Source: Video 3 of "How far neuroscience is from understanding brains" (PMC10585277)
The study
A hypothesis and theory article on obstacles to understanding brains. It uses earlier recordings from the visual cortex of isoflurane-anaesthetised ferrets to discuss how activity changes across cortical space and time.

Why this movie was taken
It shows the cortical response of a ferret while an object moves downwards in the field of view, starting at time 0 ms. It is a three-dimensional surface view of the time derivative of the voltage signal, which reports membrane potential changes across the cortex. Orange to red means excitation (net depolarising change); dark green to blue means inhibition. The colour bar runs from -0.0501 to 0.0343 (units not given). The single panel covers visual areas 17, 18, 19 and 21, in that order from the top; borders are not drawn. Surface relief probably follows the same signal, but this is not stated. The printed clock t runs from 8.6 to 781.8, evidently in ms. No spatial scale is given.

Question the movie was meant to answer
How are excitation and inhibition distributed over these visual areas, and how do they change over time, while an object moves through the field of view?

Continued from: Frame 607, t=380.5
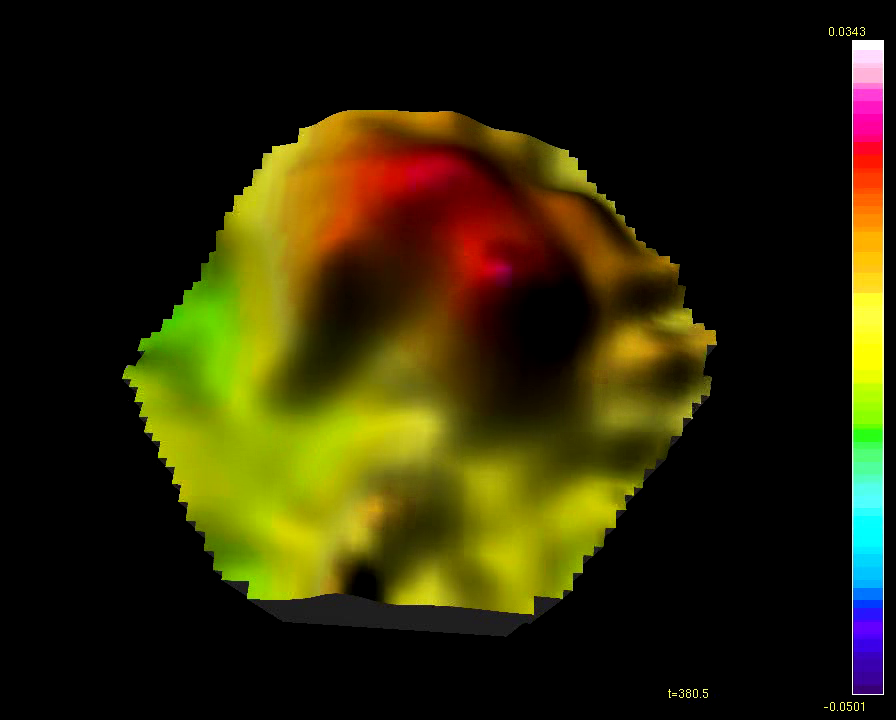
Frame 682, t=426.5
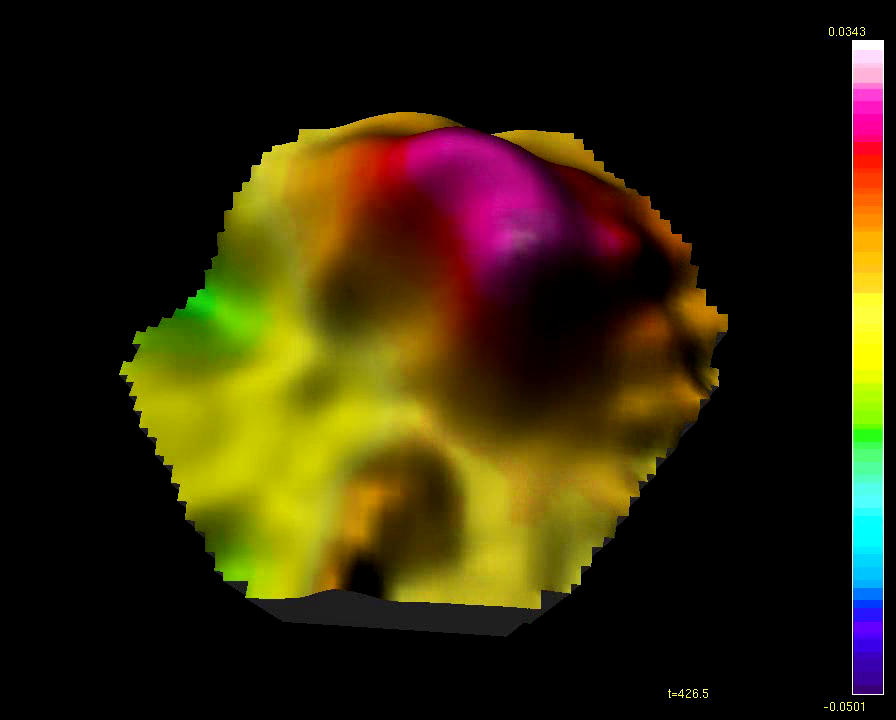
The second surge now engages as much cortex as the first, as the two accelerating 17/18 populations fuse. Both climb in place until about 395 ms; neurons between them then catch up, and by 412 ms they form one band depolarising very fast. The forward end leads by 426 ms, still rising and a little short of the first surge's peak. Filling-in between the two sites suggests converging thalamic, horizontal and feedback input amplified by recurrent excitation, rather than a single travelling peak. In this laboratory's matching stimulus the bar crosses the centre of gaze at about 412 ms (PMC3691547), so central drive is a plausible trigger. Further ahead, another group strengthens from about 395 ms, and the far margin rises, so recruitment extends forward again, perhaps along the object's future path.

The 19/21 core also recovers, modestly, from about 374 ms and clearly by 388 ms. Its rise roughly 15 to 20 ms after 17/18 fits renewed feedforward drive. The cortex around it returns to about the printed zero or slightly above.

The near margin behind the response stays within about 0.002 of its resting rate, so net inhibition isn't yet evident there.

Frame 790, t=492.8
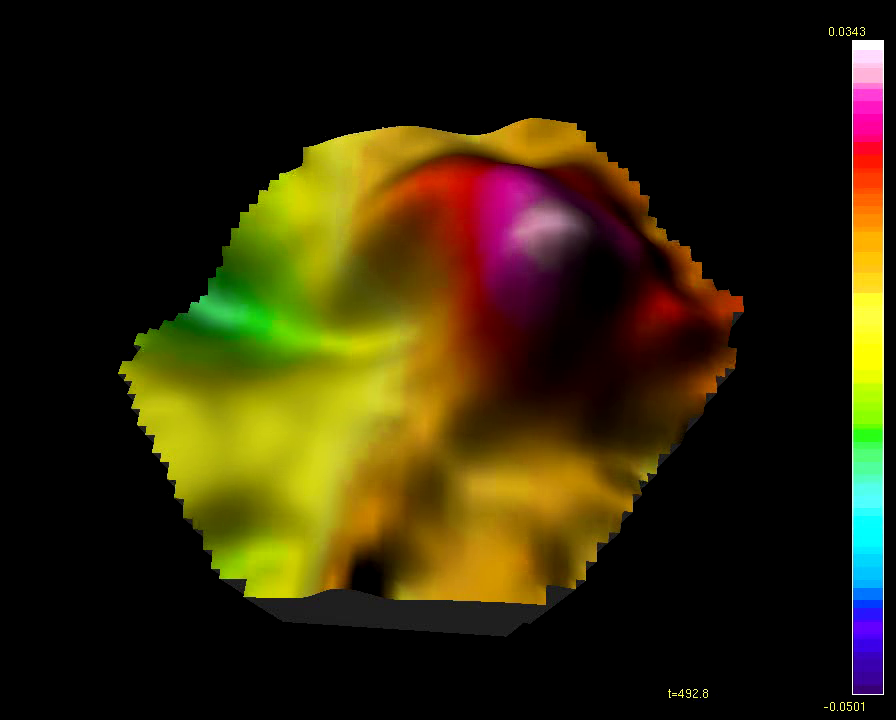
The 17/18 response now consolidates into one forward focus, with excitation ahead and a growing negative zone behind. The leading neurons depolarise faster until about 460 ms, near the top of the scale and at least matching the first surge, then hold. Behind them, the rear of the fused band slows steadily from about 448 ms, so the response moves forward mainly by unequal decay. This fits thalamic drive leaving the rear of the map as the object moves. Ahead, recruitment strengthens to the far margin by about 448 ms, then narrows to a patch there, perhaps along the future path.

The near-margin patch falls clearly below its resting rate after about 470 ms, the first lasting drop of this kind, and reaches about 0.004 below it by 492.8 ms. A rate below rest makes trailing inhibition plausible for the first time, though fading excitation could also produce it. The negative zone extends a little inward, but cortex between the foci stays above rest.

The 19/21 core broadens rather than climbs. Weakly positive cortex now links it with 17/18, so the foci are no longer fully separate; feedforward, feedback or horizontal axons could build this bridge.

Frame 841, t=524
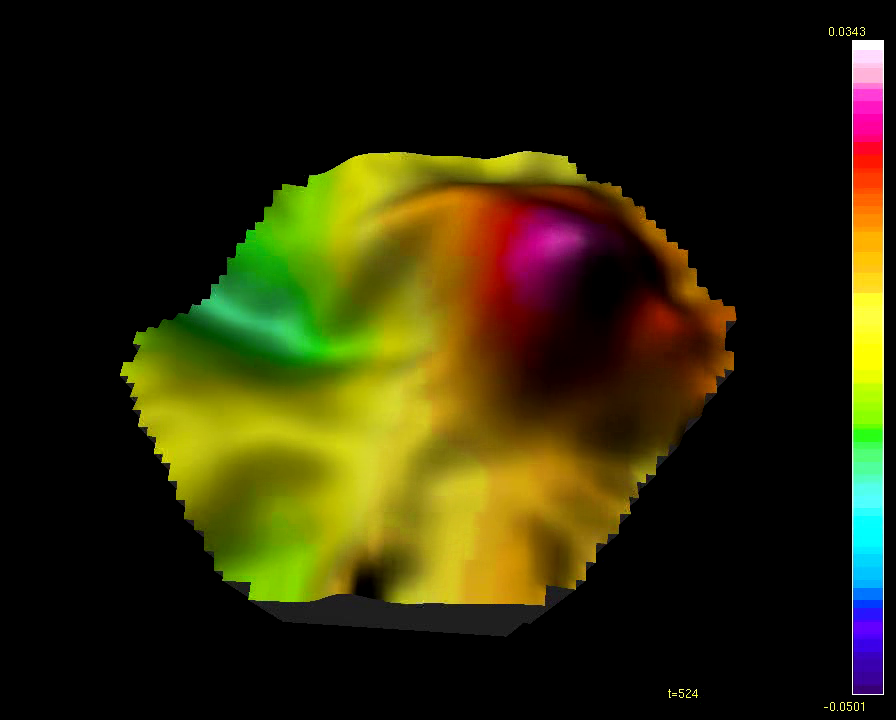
The second surge is now past its peak, and excitation is slowing across 17/18 and 19/21 almost together. The leading 17/18 neurons slow gently at first, then faster after about 513 ms, but remain the fastest-depolarising group. Behind them, the rear of the band falls to just below the printed zero and the outer margin to below rest. The focus shrinks from behind with little advance, which fits synaptic depression, inhibition and smaller driving force catching up, with thalamic input waning at the rear.

The negative zone behind the response deepens to about 0.006 below rest and widens, from the near margin toward area 17 and a little inward. Its steady growth while the rear slows supports trailing inhibition, although lost excitation leading to repolarisation would look similar.

The 19/21 core weakens to near the printed zero and its rear flank slows toward its resting rate without yet passing below it, so feedforward drive may be falling. The positive bridge I described survives mainly on the forward side, while the patch ahead eases slightly.

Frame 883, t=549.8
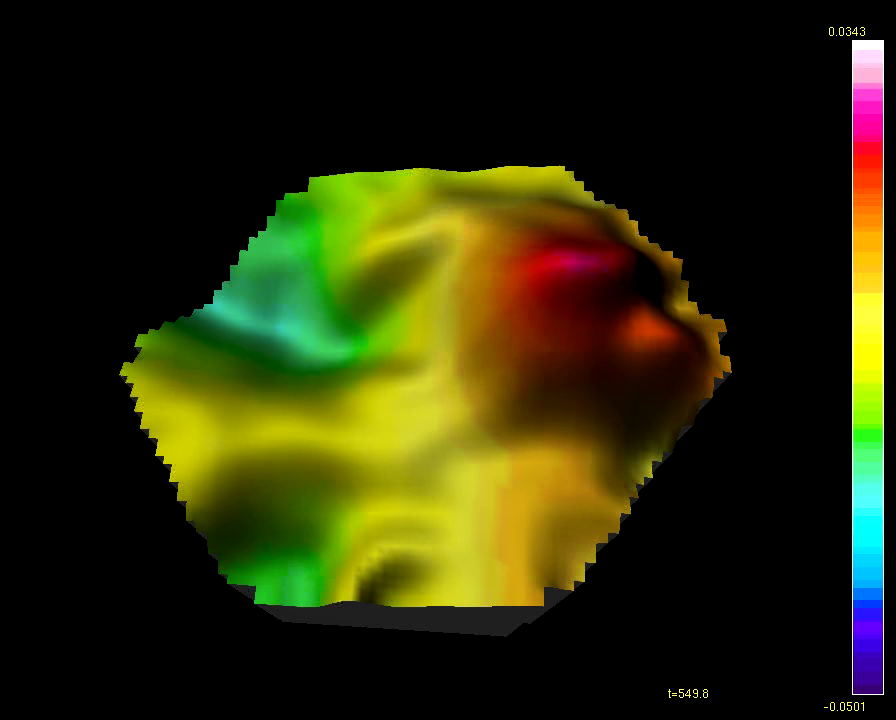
Excitation keeps draining from the object's 17/18 response. The leading neurons lose speed steadily, their rate of change falling from near the top of the scale to a smaller, still clearly positive peak. They are still depolarising, but synaptic depression, inhibition and waning thalamic input are probably overtaking recurrent excitation. The rear flank fades most, leaving the maximum on the forward side without any new surge there. The patch ahead nearly holds its rate and becomes distinct as the main focus weakens. Input to part of the object's future path could sustain it, but so could ongoing activity.

Behind the response, the negative zone broadens toward area 17 and inward between the foci, deepening only modestly. The rear flank of 19/21 also turns more negative, mainly after 541 ms. Negative change at two sites as excitation slows fits trailing inhibition in both maps, or repolarisation after shared drive fades. The forward bridge between the areas narrows but stays weakly positive, so the decline isn't uniform.

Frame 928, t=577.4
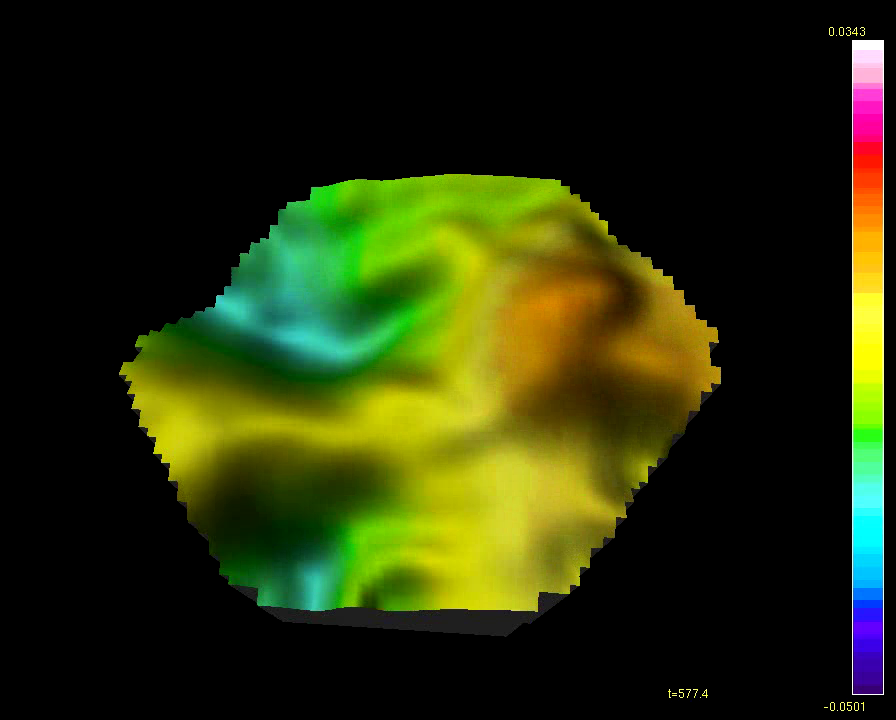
Excitation is now collapsing across the object's 17/18 representation as the second surge ends. The leading neurons lose speed steadily, their rate of change falling by roughly half on the bar, but they stay above the printed zero: they are still depolarising, more slowly. The patch ahead, which I thought might have its own sustaining input, holds only until about 559 ms and then fades too, so it probably depended on drive shared with the main focus. No new peak appears further along, so the response wanes in place.

The forward bridge to 19/21 slips from weakly positive to about the printed zero, mainly after 565 ms, while the forward part of area 17 falls back toward its resting rate. The negative zone behind the response deepens and pushes inward, and the rear flank of 19/21 turns more negative, most clearly after about 568 ms; both are now well below rest. Such a broad, nearly joint decline fits loss of shared thalamic and recurrent excitation, with inhibition probably speeding repolarisation behind the response. This signal cannot separate the two.

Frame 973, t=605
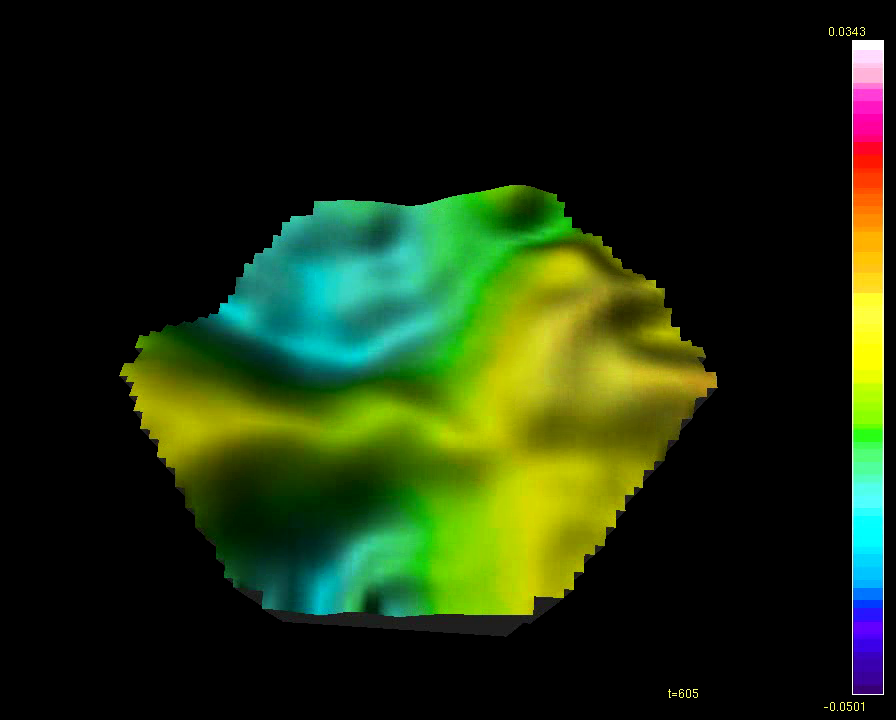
The leading 17/18 population nearly stops depolarising, and repolarisation takes over much of the map behind it. The forward focus loses speed gradually until about 586 ms, then shrinks faster and reaches about the printed zero by 600 to 605 ms. That is still above the resting rate of -0.015, so neurons there are probably at or close to the peak of their depolarisation rather than back at rest. Only a small patch at the far margin stays just above the printed zero, so I tied it too closely to the main focus: it fades alongside but slightly outlasts it.

The negative zone advances steadily from the near margin across area 17 and inward, deepening as it goes, and ends sharply along the focus's flank. About a third of the field is now below rest. The rear flank of 19/21 also deepens and widens inward, nearly as far as 17/18, while the strip between stays above rest. Negative change growing at two separate sites, rather than uniformly, favours locally recruited inhibition in both maps. Withdrawal of thalamic and recurrent drive from the most strongly depolarised neurons could still contribute.

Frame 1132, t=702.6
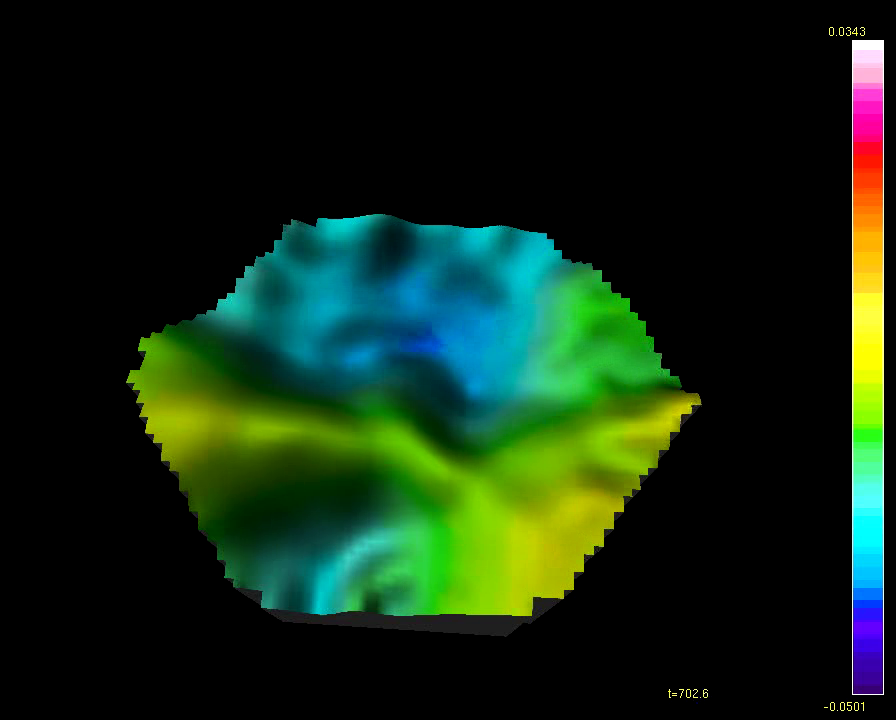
Repolarisation now sweeps through the 17/18 map in the order in which excitation crossed it. The negative zone advances inward quickly between about 605 and 640 ms, over cortex that had carried the rear of the second surge, and its edge then nearly stalls beside the former forward focus. From about 686 ms the zone deepens again. The steepest negative rate also moves forward, from the rear of the map to cortex beside the former focus by about 660 ms, and stays there to 702.6 ms. Cortex at the far margin only returns to about its resting rate by roughly 690 ms. Neurons that depolarised last are therefore also turning last. This would fit thalamic drive ending in sequence, with local inhibition probably steepening the fall, though the signal cannot separate the two.

The 19/21 rear flank at first keeps pace, falling about as steeply as 17/18 by 625 ms, and then eases while 17/18 steepens again. Matched repolarisation in both maps is therefore brief. The strip between the areas stays at or above rest throughout, so the decline is strongest where excitation had been strongest.

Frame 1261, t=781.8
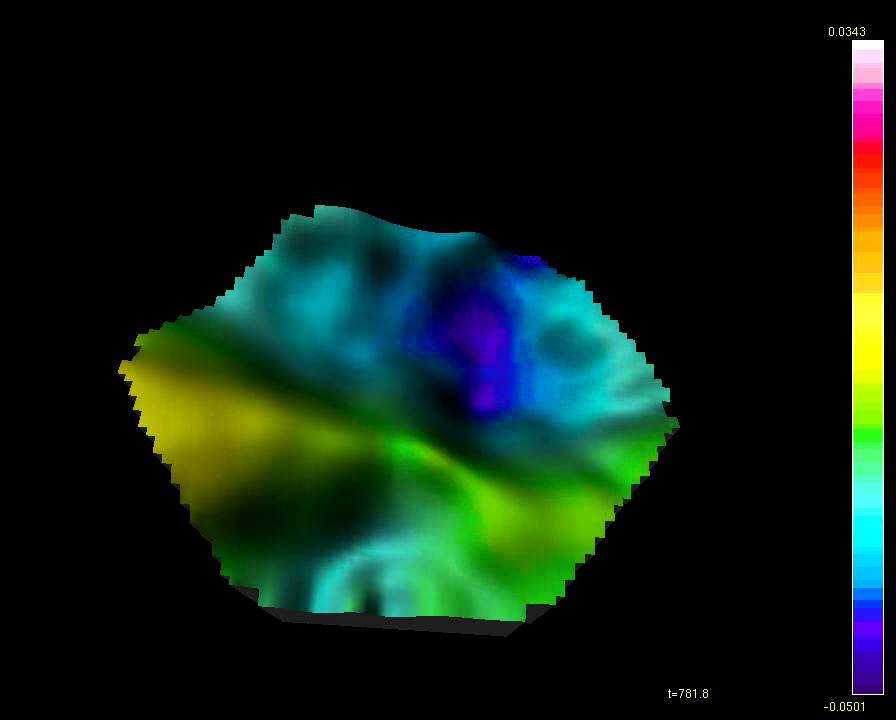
Repolarisation now reaches its fastest rate in the movie, concentrated in the part of 17/18 that depolarised last. Neurons beside the former forward focus plunge until about 728 ms, then keep falling near the bottom of the scale. A second group toward area 19 follows, clearly from about 743 ms, and a continuous steep zone joins them by 769 ms. The forward margin falls progressively from its inner side, while neurons at the rear ease slightly, so the sequence continues.

Measured from rest, the steepest fall is about 0.031, smaller than the fastest rise of about 0.046, so its size alone doesn't demand active inhibition. In this laboratory's matching stimulus the bar stays on the screen for 825 ms (PMC3691547), so the fall probably isn't a response to the object disappearing. Delayed inhibition, collapsing recurrent excitation and thalamic drive moving out of this part of the map could each contribute.

The forward side of 19/21 slips back to about its resting rate after about 756 ms, later than 17/18, which fits declining feedforward input. Its rear flank stays below rest, and the near margin between the areas stays above rest, so the shutdown is regional. The movie ends before the rates return to baseline, with 17/18 still repolarising.

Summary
Areas 17, 18, 19 and 21 carry linked maps of visual space. Thalamic input and long-range axons depolarise neurons in them, recurrent excitation amplifies this, and inhibition limits it. The cortex starts at a nearly uniform resting rate, about -0.015 on the bar (8.6 ms), and later rates are best read against that level. From about 50 ms the 17/18 population begins to depolarise, and a 19/21 site follows about 20 ms later. Both are near the top of the range by 160 ms, and by 185 ms almost the whole field is depolarising. Between 205 and 345 ms, the fastest depolarisation in 17/18 passes inward while cortex ahead is recruited. A second surge starts around 356 ms. Two sites fuse, and by 493 ms a forward focus leads, while 19/21 recovers only modestly. Rates lastingly below rest first appear behind this focus at about 470 ms. Excitation fades until the focus reaches the printed zero near 605 ms. Repolarisation then crosses 17/18 from rear to front and is steepest at the end (728–781.8 ms), before any return to baseline.

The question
The movie answers this partly. The changing distribution is clear: paired foci in 17/18 and 19/21 (159.6 ms), excitation shifting inward through 17/18 (343.6 ms), a forward focus with a zone below rest behind it (524 ms), and strongly negative rates across 17/18 and part of 19/21 while cortex between them stays above or near rest (781.8 ms). Excitation thus leads and negative change trails. However, a rate below rest could be active inhibition or simply fading excitation, and negative readings on the bar before about 470 ms mostly mark cortex at or above rest. Assignment to individual areas is approximate without borders. The object's mapped position is not shown, although the inward shift matches the medial movement reported for downward-moving bars (PMC3691547). With one recording, ongoing activity also can't be excluded.

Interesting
First, 17/18 responds in two surges. The second grows by two sites filling in, although the response as a whole keeps shifting inward. Earlier depolarisation ahead may prime those neurons; the band across 17/18 at 165–196 ms resembles the one reported ahead of a moving bar at 170–205 ms (PMC3691547). The pattern is clear, the priming uncertain. Varying object speed, or stopping the object midway, while silencing 19/21 would test it.

Second, 19/21 nearly matches 17/18 at 159.6 ms but barely joins the second surge. Its neurons may adapt, or pool so much of the path that later motion adds little. I am fairly sure of the difference but not its cause. Starting the object at later positions would separate these.

Third, repolarisation follows the order of recruitment. At the forward sites the steepest fall comes about 300 ms after the fastest rise, longer than the average of about 138 ms reported for bars starting in the periphery (PMC5360108). If this stimulus also lasted 825 ms, the object is still moving. Delayed inhibition, recurrent collapse or drive moving on could explain the fall; I favour a mixture, with low confidence. Whole-cell recording of inhibitory conductance, with changed object speed, would distinguish them.

